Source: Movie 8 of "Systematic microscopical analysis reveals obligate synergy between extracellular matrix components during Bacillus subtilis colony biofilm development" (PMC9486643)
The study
The authors use time-lapse confocal microscopy to follow B. subtilis colony biofilms on agar, from deposition of the founding cells to mature structures, and compare the wild-type strain NCIB 3610 with mutants lacking extracellular matrix components.

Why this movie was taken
It records the outer edge of a wild-type (NCIB 3610) colony on MSgg agar at 30 °C. B. subtilis grows on agar as long chains of connected cells. The colony was founded from a mixture of about 20% cells making GFP constitutively and 80% non-fluorescent cells of the same strain, to give contrast; grey to white signal is GFP, and unlabelled cells are dark. Single panel, 10x objective, from z-stacks (probably shown as a projection). The colony centre lies to the left and the radial outward direction points right. One image every 10 min; the printed clock gives approximate time since cells were deposited, 10h:30m to 24h:20m. Scale bar 100 µm.

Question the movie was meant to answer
How does the biomass at the colony edge behave over this period, and how do the cell chains move and arrange themselves?

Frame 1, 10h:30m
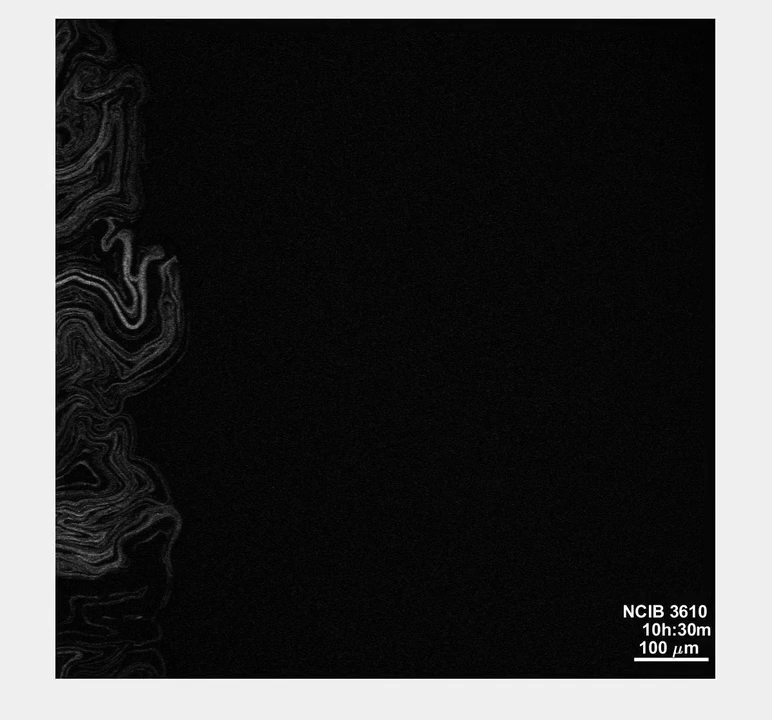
The colony rim is a sheet of non-motile *B. subtilis* chains, already folded into bundles and creeping onto bare agar. In chaining cells, daughters generally stay joined after division because the autolysins that would separate them are poorly expressed. Each cell elongates along the chain axis, so a chain lengthens throughout, and where neighbours, matrix or agar friction resist it, it should buckle sideways. Other work shows that matrix producers secrete exopolysaccharide and TasA fibres, which bind chains together, and the surface protein BslA.

Because daughters stay attached, GFP marks lineages: the labelled fifth of founders have become long, continuous strands, while the dark lanes between them are probably unlabelled sister chains. The movie tests whether the rim keeps advancing and whether growth alone can move and reorder chains.

At 10h:30m the labelled chains run parallel within bundles that bend into hairpins and whorls, as expected if growth has outpaced available space. Several follow the border in loops rather than pointing outward, so the front is lobed, probably where folded bundles push ahead. The dark area near the bottom could be unlabelled biomass or open agar. Beyond the rim no fluorescent cells appear, even in the close-up, giving no sign of labelled scouts swimming or swarming ahead.

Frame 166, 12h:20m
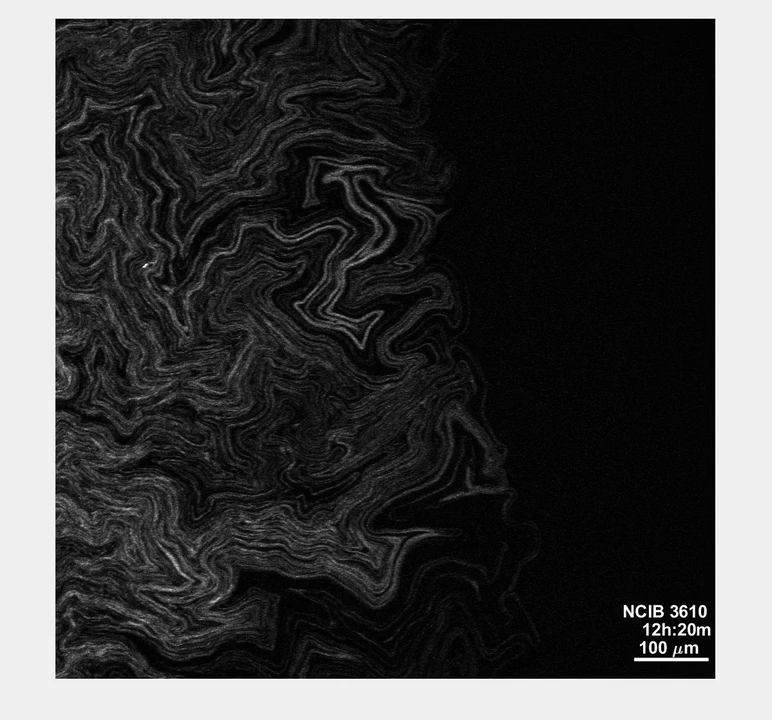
The rim is being pushed outward by chain growth across a broad zone behind it, not only by extension at the very edge. The front advances about 390–490 µm in 110 min, a nearly steady 3.5–4.5 µm/min, fastest along the part with the dark area. Outward speed rises almost evenly toward the border: near 12h:10m it climbs from about 1.2 µm/min in the innermost biomass in view to about 4 µm/min some 500 µm farther out, as expected if chains all through this zone elongate and each pushes those outside it. The conspicuous hairpin bundle rides along for roughly 300 µm while the biomass between it and the border about doubles in width, so cells on both sides of it contribute.

The hairpin first lengthens along the border, then from about 11h:40m its tip bends, and by 12h:20m its limbs zigzag. This fits elongating chains confined by neighbours and buckling again into folds upon folds. Bundles stay recognisable and keep their neighbours, which argues for collective displacement over individual motility. Inner chains also become denser and brighter while the bare agar does not, perhaps through compression or stacking into extra layers.

The dark area questioned earlier is probably unlabelled biomass: it moves outward with the rim, bounded by faint labelled chains on its outer side.

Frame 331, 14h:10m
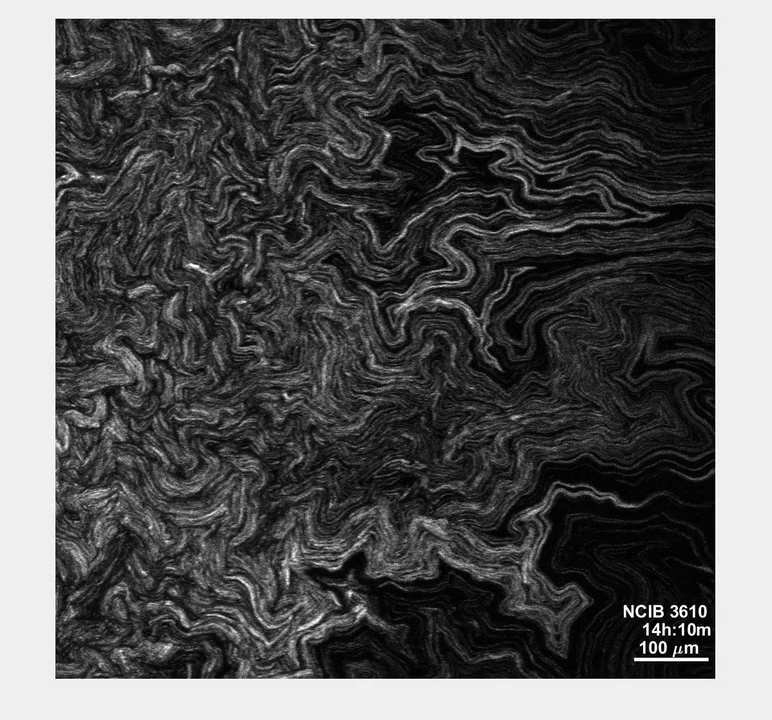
Growth is still driving the rim outward, but expansion is now strongly graded: outer chains are carried forward and drawn out, while inner chains slow and crumple. The front holds about 4 µm/min until it leaves the field by about 13h:50m. The hairpin's outermost fold travels at roughly 3 µm/min, yet a bright spot deeper inside moves only about 0.6 µm/min. This gradient stretches the hairpin into long, radially aligned strands, so outward flow probably aligns chains.

Deeper in, the smooth bundles break up into short, tight kinks. The labelled band bordering the dark wedge lengthens and folds like an accordion, so its chains must have elongated faster than the space between its ends. Resistance from neighbours, matrix or agar friction probably forces this, and overlapping folds suggest stacking into layers; buckled chains of another *B. subtilis* strain become multilayered (PMC6533293). Faint strands now fill the wedge, supporting unlabelled biomass.

GFP signal flickers from image to image over the whole field, while the labelled biomass also brightens gradually. A single brighter or dimmer image therefore says nothing about compression, though the slow rise is compatible with it.

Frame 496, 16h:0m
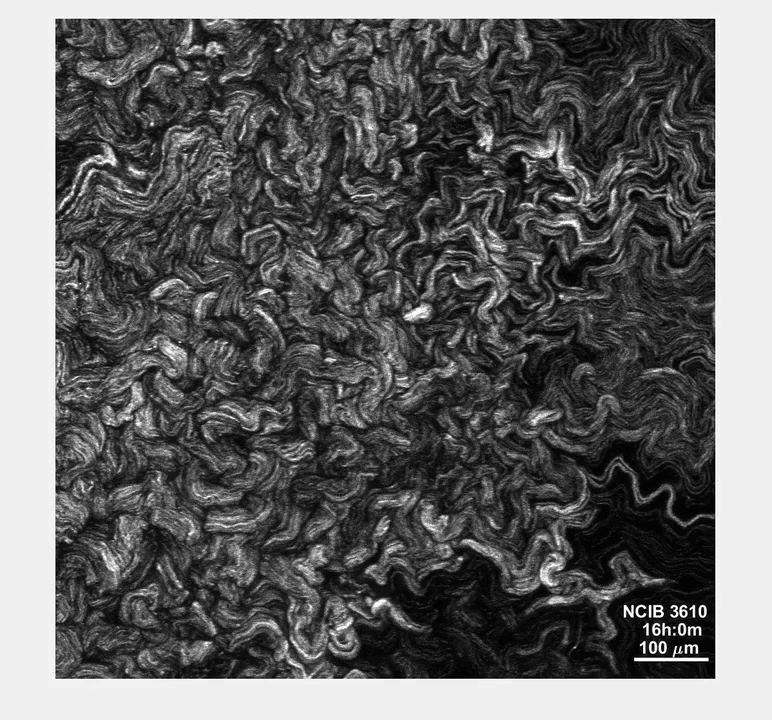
Chains in the outer zone, drawn out radially earlier, are now buckling in turn, so that alignment was transient. They still elongate, but the outward flow that stretched them dies away and the speed gradient reverses in mid-field. Until about 15h:00m chains near the outer limit of view are still pulled outward (the labelled spur at the wedge advances about 1.3 µm/min, then roughly 0.7 µm/min). Mid-field chains, however, almost stall at 0.2–0.3 µm/min, while biomass nearer the centre keeps coming at 0.35–0.45 µm/min. Over the interval inner bundles move about 45 µm and mid-field ones only about 30 µm, so the biomass between them is shortened radially by roughly 10%.

This squeeze adds to the length the chains gain by growth, and both go into folds. The strand along the wedge's upper border turns from gently wavy to a sharp zigzag, the long strands above it crumple, and the distance over which neighbouring chains share a direction falls from about 22 to 13 µm. Buckling thus spreads outward, probably as the growing margin, now out of view, leaves these chains behind.

In the deeper biomass loops tighten and smooth patches break into short, sharply bounded blocks, perhaps pushing over or under neighbours into extra layers; this projection cannot show height. Field-wide brightness alternates from one image to the next, so it does not measure stacking.

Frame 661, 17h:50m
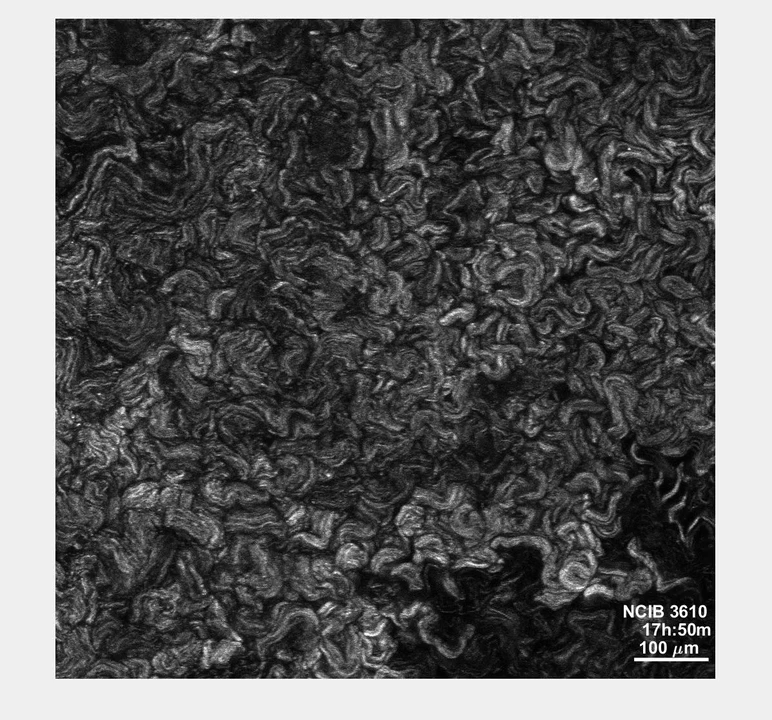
Buckling has now run through the whole field, and the zone of compression moves outward with it. At first the outermost chains nearly stand still (about 0.1 µm/min or less until 17h:00m) while mid-field biomass pushes into them at about 0.4 µm/min. The long, wavy outer strands are squeezed and crumple until they resemble the short, tight folds of the interior. Over the interval mid-field chains move about 47 µm and outer ones about 20 µm, shortening the biomass between them by roughly 10%, while biomass on the central side lengthens by about 8%. From about 17h:10m the outer chains are carried along too, so outward transport has shifted outward and not stopped. Growth of the biomass behind, perhaps with matrix swelling, probably drives this. At the wedge, the advancing biomass squeezes the unlabelled chains.

Beside the wedge, one labelled bundle winds from an open bend into a closed coil, as expected of a growing filament bundle pinned by its neighbours. The zigzag strand steepens, then shows only as isolated limbs after 17h:10m. Its crests have probably tilted out of focus or been covered by unlabelled chains, though breakage is possible.

At 17h:40m two patches of previously visible labelled chains turn dim and lose strand detail. The change is abrupt and local, which fits chains leaving the sampled height; lysis cannot yet be excluded. The field-wide dip at 17h:30m lasts a single image and carries no biology.

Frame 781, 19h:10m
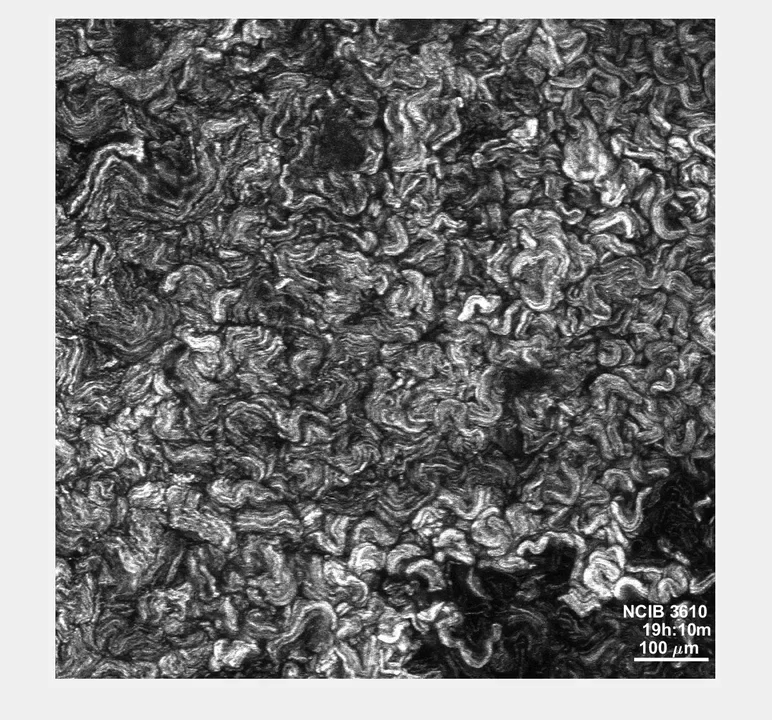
Chains in the rim's wake still move outward as a graded, connected mass. The bright mid-field fold and the coil on the spur each drift by about 30 µm in 80 min, roughly 0.4 µm/min, so the spacing between them barely changes. Biomass nearer the centre moves only about 10 µm, so the inner two-thirds of the field lengthens radially by 4–5%, while the outermost chains are still very slightly compressed. Part of the new material therefore goes into in-plane expansion, whether it comes from chain growth or from matrix.

Folding has become local. The mid-field fold goes from a short bar to a tight S, and the smooth labelled band arching over the wedge becomes crinkled along its length, as growth within a packed, probably matrix-bound mass would do. Across the field as a whole, however, the typical length of a fold hardly changes after 18h:00m. Some growth may also go vertically, which this projection cannot settle. The remaining zigzag limbs drift outward, most leaving view or fading. Neighbouring bundles largely keep their order, again arguing against individual motility.

The two dim patches persist and darken relative to their surroundings, especially from 18h:50m. In the one nearer the centre, faint signal and strands return in some images (18h:20m, 18h:40m, 19h:00m) and vanish in the next. Chains lost to lysis could not come back, so at least part of this patch is intact biomass at another height.

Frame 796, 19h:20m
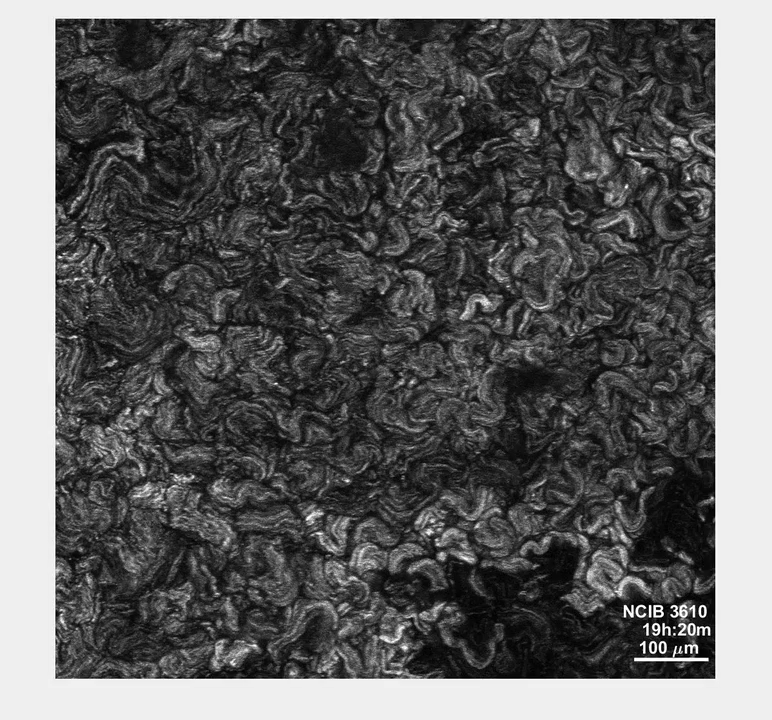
The packed chains barely rearrange in these 10 minutes, as expected of a crowded mass in which growth now shows only as slow folding. The bright mid-field fold, the coil on the spur and the crinkled arch all keep their shape and neighbours. Any displacement is at most a few micrometres, compatible with the earlier drift of about 0.4 µm/min but too small to measure in one step.

GFP signal drops sharply across the whole field, yet no bundle breaks up or disappears. Stable GFP halves by dilution only over about a doubling of biomass, and chains lengthening that much would visibly refold; death or lysis should be patchy. The drop is therefore most likely another imaging or focus fluctuation, and the two dark patches, which dim with everything else, still give no clear evidence of cell loss. A few point-like specks stand out against the dimmer bundles, possibly single brighter cells, but they need to persist before they mean anything.

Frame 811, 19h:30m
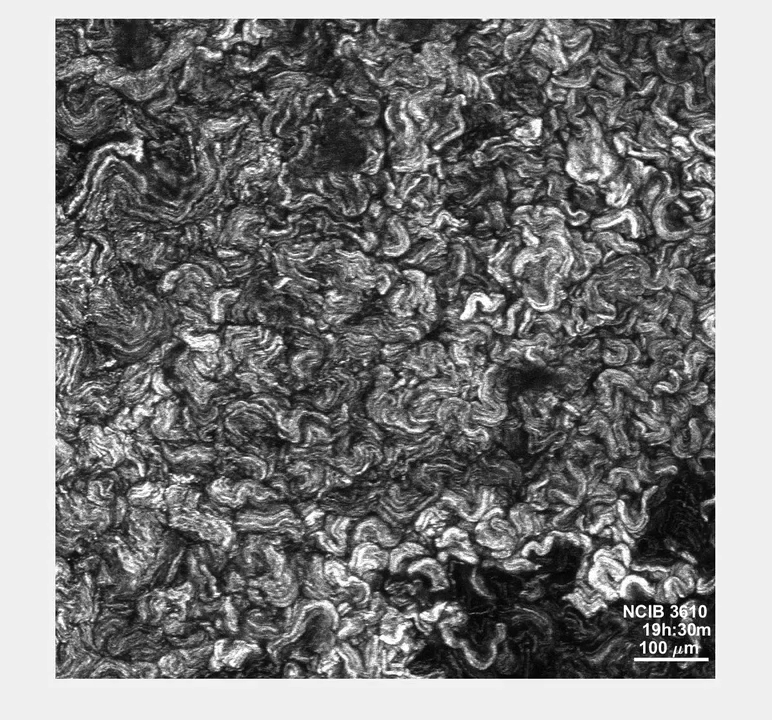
The packed chains again hold almost still over these 10 minutes, so growth continues, if at all, too slowly to show in a single step. The mid-field fold, the coil on the spur and the crinkled arch over the wedge keep their shapes and neighbours, as expected where each bundle is held by those around it and probably by matrix.

GFP signal rebounds across the whole field in the same bundles. Constitutive synthesis could not plausibly raise stable GFP this much in 10 minutes, and lysed cells would not regain it, so the rebound strengthens the view that the previous drop was an imaging fluctuation.

The two dark patches brighten slightly less than their surroundings but stay in place and do not spread. Both formed where labelled chains had been visible earlier, so sparse labelling does not explain them; a local height difference remains more likely than progressive cell loss. Thin labelled strands are again discernible inside the wedge, consistent with mostly unlabelled biomass there. The point-like specks no longer stand out, so they carry no weight.

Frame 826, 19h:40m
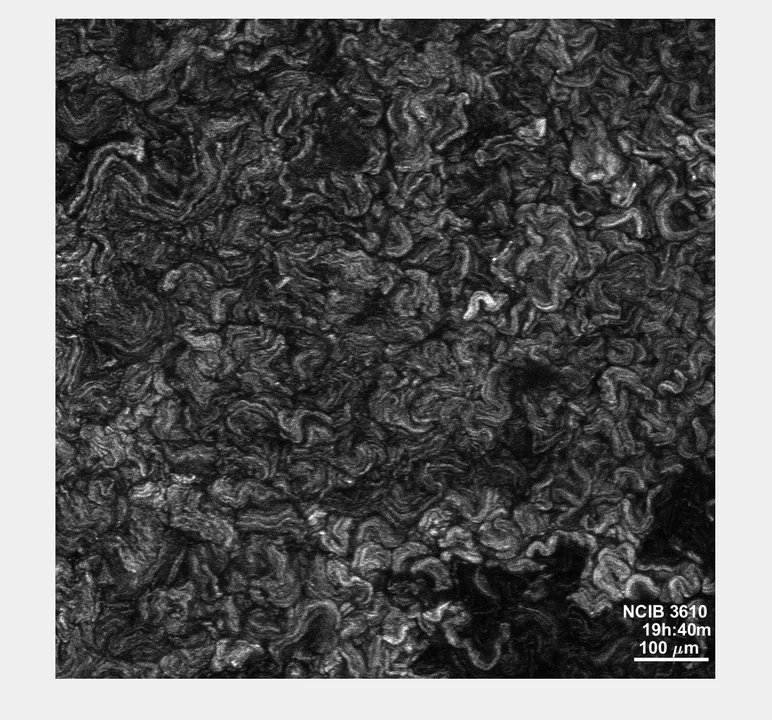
The packed chains again keep their arrangement over these 10 minutes, so any growth adds too little length to refold a bundle visibly. The mid-field fold, the coil on the spur and the wavy arch over the wedge keep their curves and neighbours. The outer biomass moves outward by about 5 µm and the innermost by about 2 µm, with no visible slippage between bundles, as expected of a crowded mass probably tied together by matrix.

GFP signal falls across the whole field, undoing the previous rebound. A down-up-down sequence in 30 minutes is too fast for dilution or synthesis of a stable protein and too uniform for lysis: weakly and strongly labelled bundles lose the same share, so overall image brightness and not the cells has changed. The mid-field fold stays conspicuous simply because its chains carry strong signal; it dims by nearly as much as its surroundings. A few point-like specks stand out again among the dimmed bundles, so bright single cells remain possible, but these frames cannot show that they are the same cells as before.

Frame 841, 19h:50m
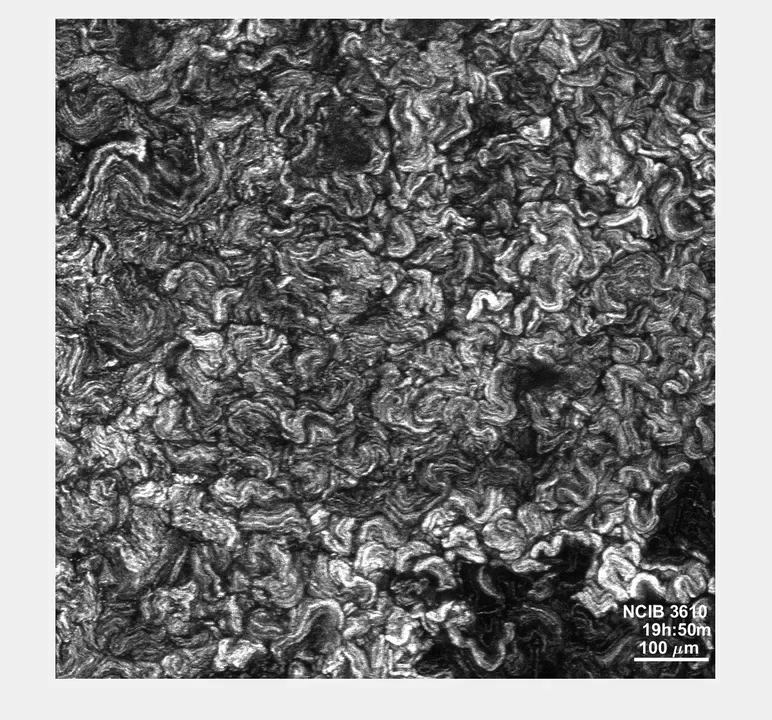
The outer chains creep outward as a connected mass, while those toward the colony centre hardly move. The mid-field fold and the coil on the spur each shift by roughly 5 µm, close to the limit of what one step can show but consistent with the earlier drift of about 0.4 µm/min. Both keep their curves and neighbours, so the bundles are carried together, as slow growth pushing from behind would do. No new fold or slippage is visible, and any chain lengthening remains too small to refold a bundle in 10 minutes.

GFP signal rebounds across the field in the same bundles, again too fast for new synthesis of a stable protein, so focus or imaging remains the likely cause. As signal returns, fine labelled strands reappear inside the wedge, supporting largely unlabelled biomass there rather than empty space. The two dark patches keep roughly their extent, again giving no sign of spreading cell loss.

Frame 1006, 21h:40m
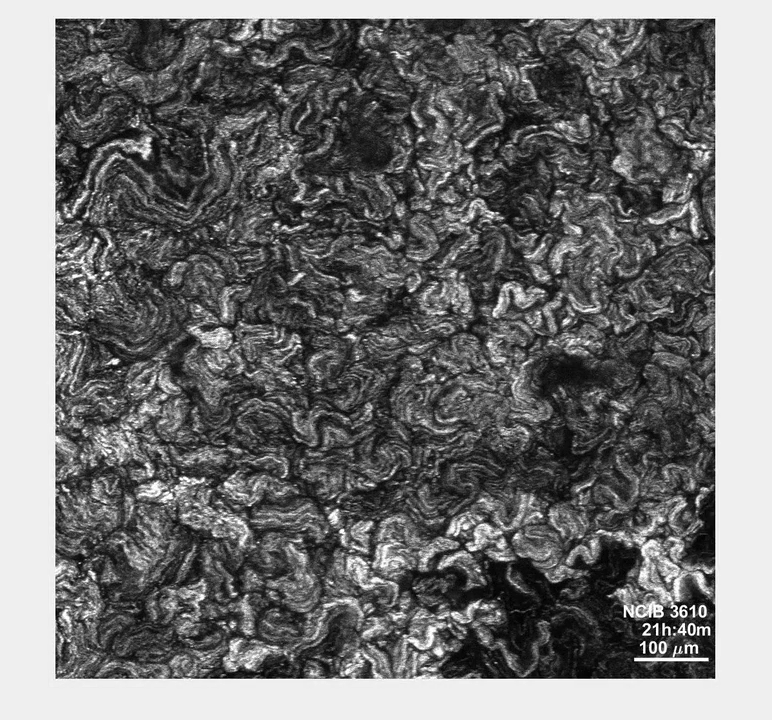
The biomass still expands in-plane, slowly and in a graded way. Over 110 minutes the mid-field fold moves outward about 40 µm and the spur coil about 50 µm (0.4–0.5 µm/min), while bundles nearest the centre move only 5–10 µm. This lengthens the intervening biomass radially by roughly 7–8%, as expected if chains throughout it keep elongating, or their matrix swells, and each part pushes those outside it. Outward speed now rises smoothly all the way to the outer limit of view: the compressed outer zone seen before has relaxed, and the whole field creeps as one sheet.

Folding continues locally: the mid-field fold opens from a hooked arch into a wider M, while neighbouring bundles largely keep their order.

Both older dark patches travel outward with their neighbours, so they belong to the biomass. The outer one broadens, and its outer side turns hazy; another dim patch appears nearer the outer margin. In the inner one, faint strands return in some images (for example 21h:00m) and fade in the next, so intact chains persist in part of it. Chains there have probably shifted height relative to the sampled planes, perhaps as early wrinkling, though overgrowth by unlabelled chains, or local lysis in the outer patch, remains possible.

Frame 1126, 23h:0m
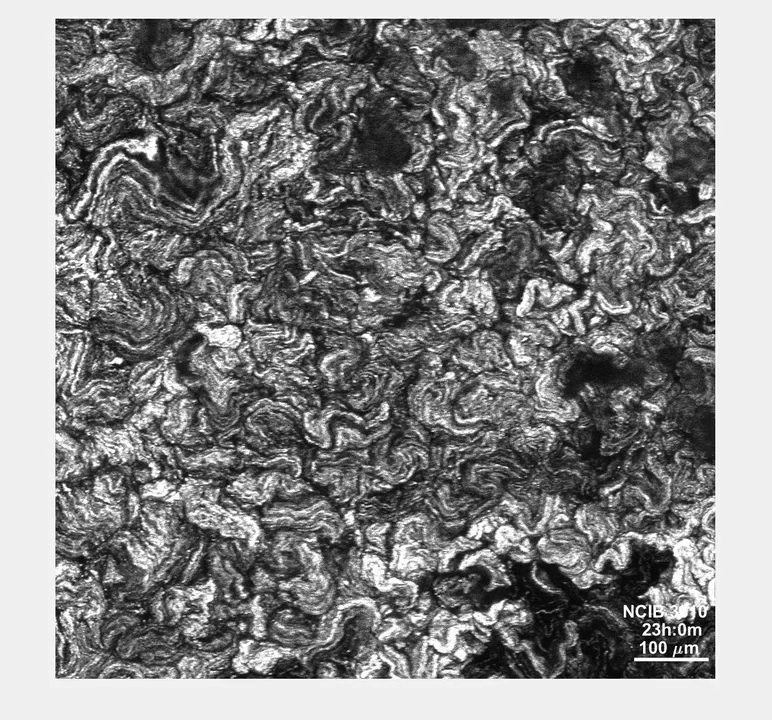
The chains keep pushing outward as a connected mass while patches of biomass turn dim in more places. The mid-field fold moves about 30 µm in 80 minutes (0.4 µm/min) and bundles nearest the centre 5–10 µm, so the slow, graded expansion persists. Most folds keep their shape and neighbours, and limited lengthening is probably spread thinly through the field.

New dim patches emerge from about 22h:20m, mainly among the outer chains, and are clear by 22h:40m. They drift with the biomass and lose strand detail while nearby chains brighten, so field-wide flicker cannot explain them. One replaces much of a well-labelled cluster near the outer margin, leaving only its inner rim bright. Meanwhile the older patch nearer the centre nearly fills in with labelled strands at 22h:10m, empties at 22h:20m, partly refills at 22h:30m and empties again. Labelled chains cannot die and return like that, so this patch at least holds intact chains that move in and out of the sampled heights. The new patches have probably formed the same way, as growth under lateral compression could make a packed, matrix-bound sheet buckle. Burial under unlabelled chains or local lysis remains possible where no strands return; this projection cannot separate them.

